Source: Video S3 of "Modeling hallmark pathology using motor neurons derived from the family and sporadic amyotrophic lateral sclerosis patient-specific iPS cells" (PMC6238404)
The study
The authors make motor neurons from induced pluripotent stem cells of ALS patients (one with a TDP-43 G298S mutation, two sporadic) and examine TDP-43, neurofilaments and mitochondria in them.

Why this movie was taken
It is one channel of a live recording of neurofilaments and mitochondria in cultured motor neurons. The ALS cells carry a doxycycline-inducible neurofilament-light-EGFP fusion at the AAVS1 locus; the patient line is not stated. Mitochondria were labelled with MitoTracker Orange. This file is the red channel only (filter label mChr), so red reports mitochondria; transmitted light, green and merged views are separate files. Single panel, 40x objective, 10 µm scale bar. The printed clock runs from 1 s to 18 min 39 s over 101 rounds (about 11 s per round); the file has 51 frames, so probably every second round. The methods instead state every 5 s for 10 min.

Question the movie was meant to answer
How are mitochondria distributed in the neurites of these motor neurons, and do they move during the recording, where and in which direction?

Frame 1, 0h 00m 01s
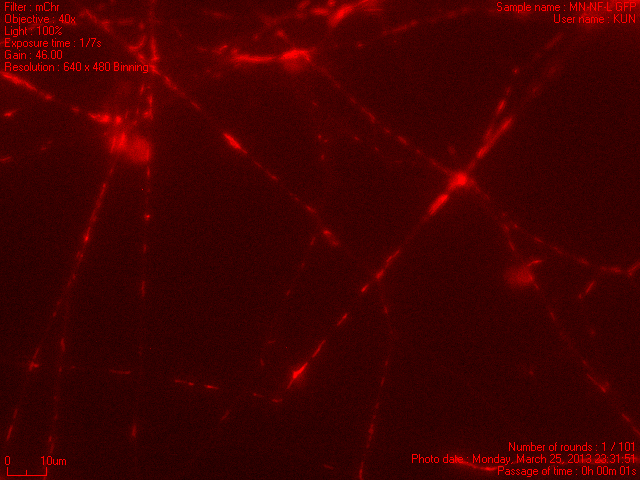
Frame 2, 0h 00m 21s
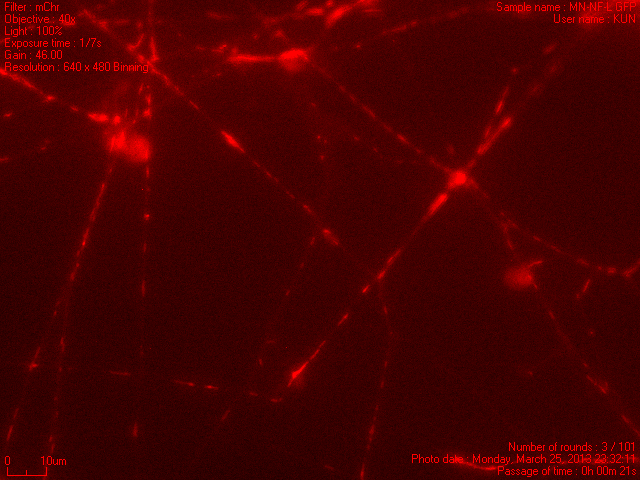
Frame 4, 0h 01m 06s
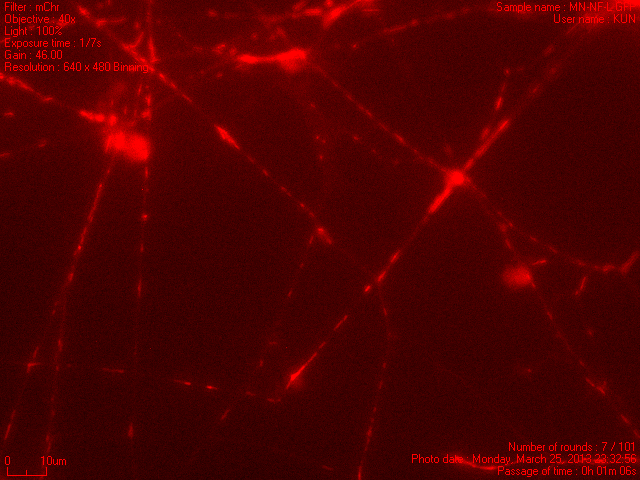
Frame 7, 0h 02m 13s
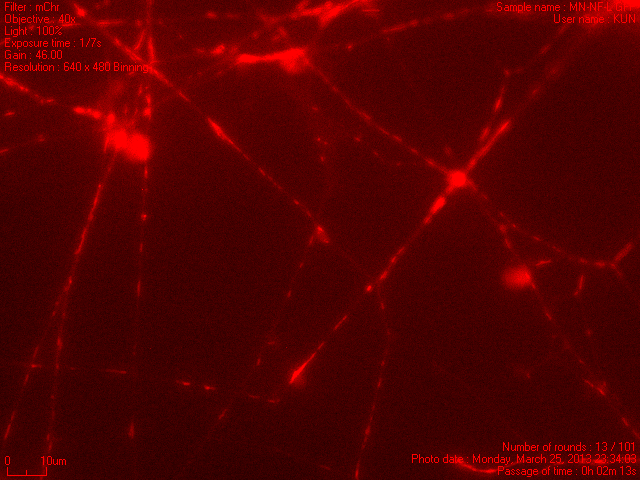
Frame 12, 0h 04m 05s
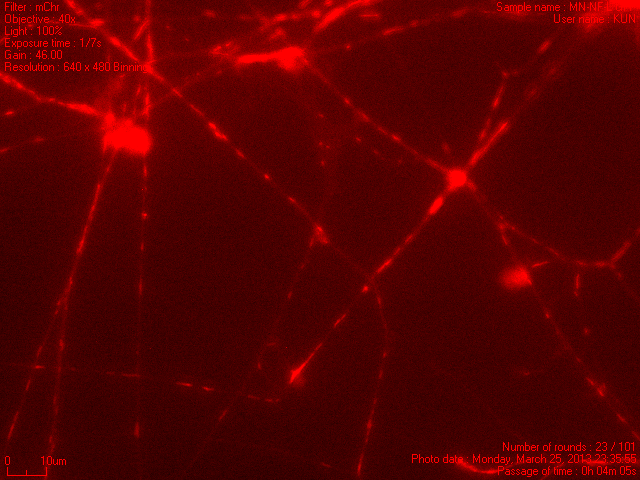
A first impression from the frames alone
The long neurite is pulled from the cluster side first, stretches, then shortens as its swollen end follows, carrying docked mitochondria about 20 µm. Seen: the cluster moves away from the branch point in the first two minutes while the swollen end stays put. The swollen end follows from about 4.5 min, the gap widens and then closes again, and both nearly stop around 12 min without rebound. Established: axons are contractile and viscoelastic, and docked mitochondria can be carried in bulk with a moving axon. Inference: the order suggests a pull arising near or beyond the cluster, followed by adhesive failure at the end. An initiating collapse at the tip would be expected to move the end first. About 20 µm of neurite must also be taken up on the far side of the cluster, yet no obvious loop or pile-up appears there, so where that length goes is unexplained.

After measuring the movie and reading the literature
One nerve fibre retracts, stretches, then shortens again
In the one nerve fibre filmed, the whole visible stretch slides back about 23 micrometres: the upstream part moves first, the swollen tip lags as the stretch between them grows by about 5 micrometres, and the length recovers as the tip passes another fibre that it bends on the way.

What pulls this neurite, and why, cannot be tested here. This is one neurite in one recording, with no low-light control, inhibitor, severing or membrane label, and the upstream end leaves the frame.

The motion itself is real. After removing stage drift measured from substrate debris, the mitochondrial cluster travels 23.0 µm and the swollen end 22.6 µm toward the upper left. The cluster leads: by 2.25 min it has moved 3.4 µm and the end 1.8 µm, after which the end waits until after about 4 min. The gap grows from 34.6 to about 40 µm by 6-7 min, falls to 34.3 µm, and ends at 35.1 µm. The distal segment stretches most, from 7.8 to 11.2 µm. Motion nearly stops after about 12 min.

The companion channels, the same field rather than repeats, add anatomy. The neurofilament label ends in a bulb, and the 'branch point' is another neurite crossing the first. The bulb starts just beyond it and passes it at frames 18-22, when the gap peaks and the end moves fastest.

Does the crossing hold the bulb? In 10 of 10 rows it is displaced with the bulb, by 2.4 µm nearby and 0.7 µm far away, and in 10 of 10 rows it partly returns. Against this, 3.3 of the 5.4 µm of stretch came before that displacement, and a control neurite on the right shifted by 0.76 µm on average in the same direction. So attachment of the end to the substrate, as the first reader proposed, remains a strong account of the early hold, with the crossing a probable later contributor.

Upstream mitochondria slide in parallel to the frame edge, so the missing length is probably taken up outside the field; this is not seen. Not all mitochondria are docked, since at least one streak moves several micrometres within the neurite early on.

Light stress is a plausible trigger. The green channel used 3 s exposures and bleached strongly, and blue light causes myosin-dependent retraction of this order elsewhere. Most other neurites in view did not retract.

The source paper shows this bulb in Fig. 5c as an inclusion moving at 0.204 µm/s. The movies favour whole-neurite retraction, at 0.020 µm/s on average and 0.056 at peak; inclusion transport is not strictly excluded. Figs 4 and 6 do not show this recording.

Proximal pull with distal lag and 3 µm of stretch is already published for explant axons. This is a single new case of a known kind.

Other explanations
1) Failure of the end's own attachment to the substrate, the first reader's version: about 40% as the main reason for the delay. For: most of the stretch precedes the crossing's deflection; a strand and a thickening remain behind. Against: release coincides with passing the crossing.
2) Collapse starting at the tip: about 7%. Against: the cluster leads and the distal segment lengthens before shortening. The end does move 1.8 µm early, so this is not zero.
3) A neurofilament inclusion transported inside a stationary neurite, the source paper's reading: about 10%. Against: bulb, swelling, cluster and upstream mitochondria travel together, net distances agree to 0.4 µm, and the fibre narrows to a strand beyond the bulb. Not excluded, since the strand persists and there is no membrane label.
4) Stage drift, focus or general field deformation: excluded for the 23 µm movement. A red control spot moved 2.4 µm, one cell body about 2 µm, a control neurite about 2 µm net. These are as large as the crossing's deflection, so only its local decay and its reversal support that part.
5) Light stress as trigger (compatible with the mechanics): about 50%. Green exposure was 3 s at 50% light; mean green fell 35.6 to 5.9 by frame 11, red background rose 54 to 73. Against: most other neurites did not retract in view, and red contrast of left neurites did not fall (10.1 to 10.2).

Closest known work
Nearest, PMC5478281 (opened by passages): in mouse olfactory explants a moving explant pulls the proximal part of an axon bundle with 'no immediate retraction of the rest of the bundle', and two tracer points separate by 3 µm. Same: proximal pull, distal lag, transient stretch measured between markers. Different: explant pull, no mitochondria, no NF-L bulb, no end released past a crossing fibre.
PMC6890775 (opened by passages): blue light at the tip caused 56 µm retraction in 10 min, reduced by myosin inhibitors, with some residues left. Same: scale, speed, residue. Different: focused tip illumination, N2a cells.
PMC5741660 (opened by passages): growth cones pulled back 15-20 µm as an actin wave approaches, abolished by myosin II inhibition. Same: upstream feature precedes end retraction. Different: outward wave, transient retraction.
PMC5544698 and PMC3823856 (not opened; abstract openings): docked mitochondria as markers of bulk forward translocation. PMC6275320 (not opened): review of contractile forces along axons.
Left as new: one example in human motor neurons with an NF-L bulb passing and bending a crossing neurite.

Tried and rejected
First wide-band kymograph mixed neighbouring neurites and printed text, axis off by about 17 px; rebuilt. Phase tracking of the bulb jumped to the residual thickening after about frame 18, so green was used. Crossing rows near the bulb (198, 205, 236) were not used. My earlier claim that the crossing was the main cause of the whole delay was withdrawn after a check: most stretch came first, and one control neurite shifted weakly too. The second bulb was rejected as a repeat. 'All mitochondria docked' is rejected: one streak goes from about 0.55 to 0.38 of the cluster-end interval in frames 1-18, several micrometres relative to the neurite; later streaks are nearly parallel.

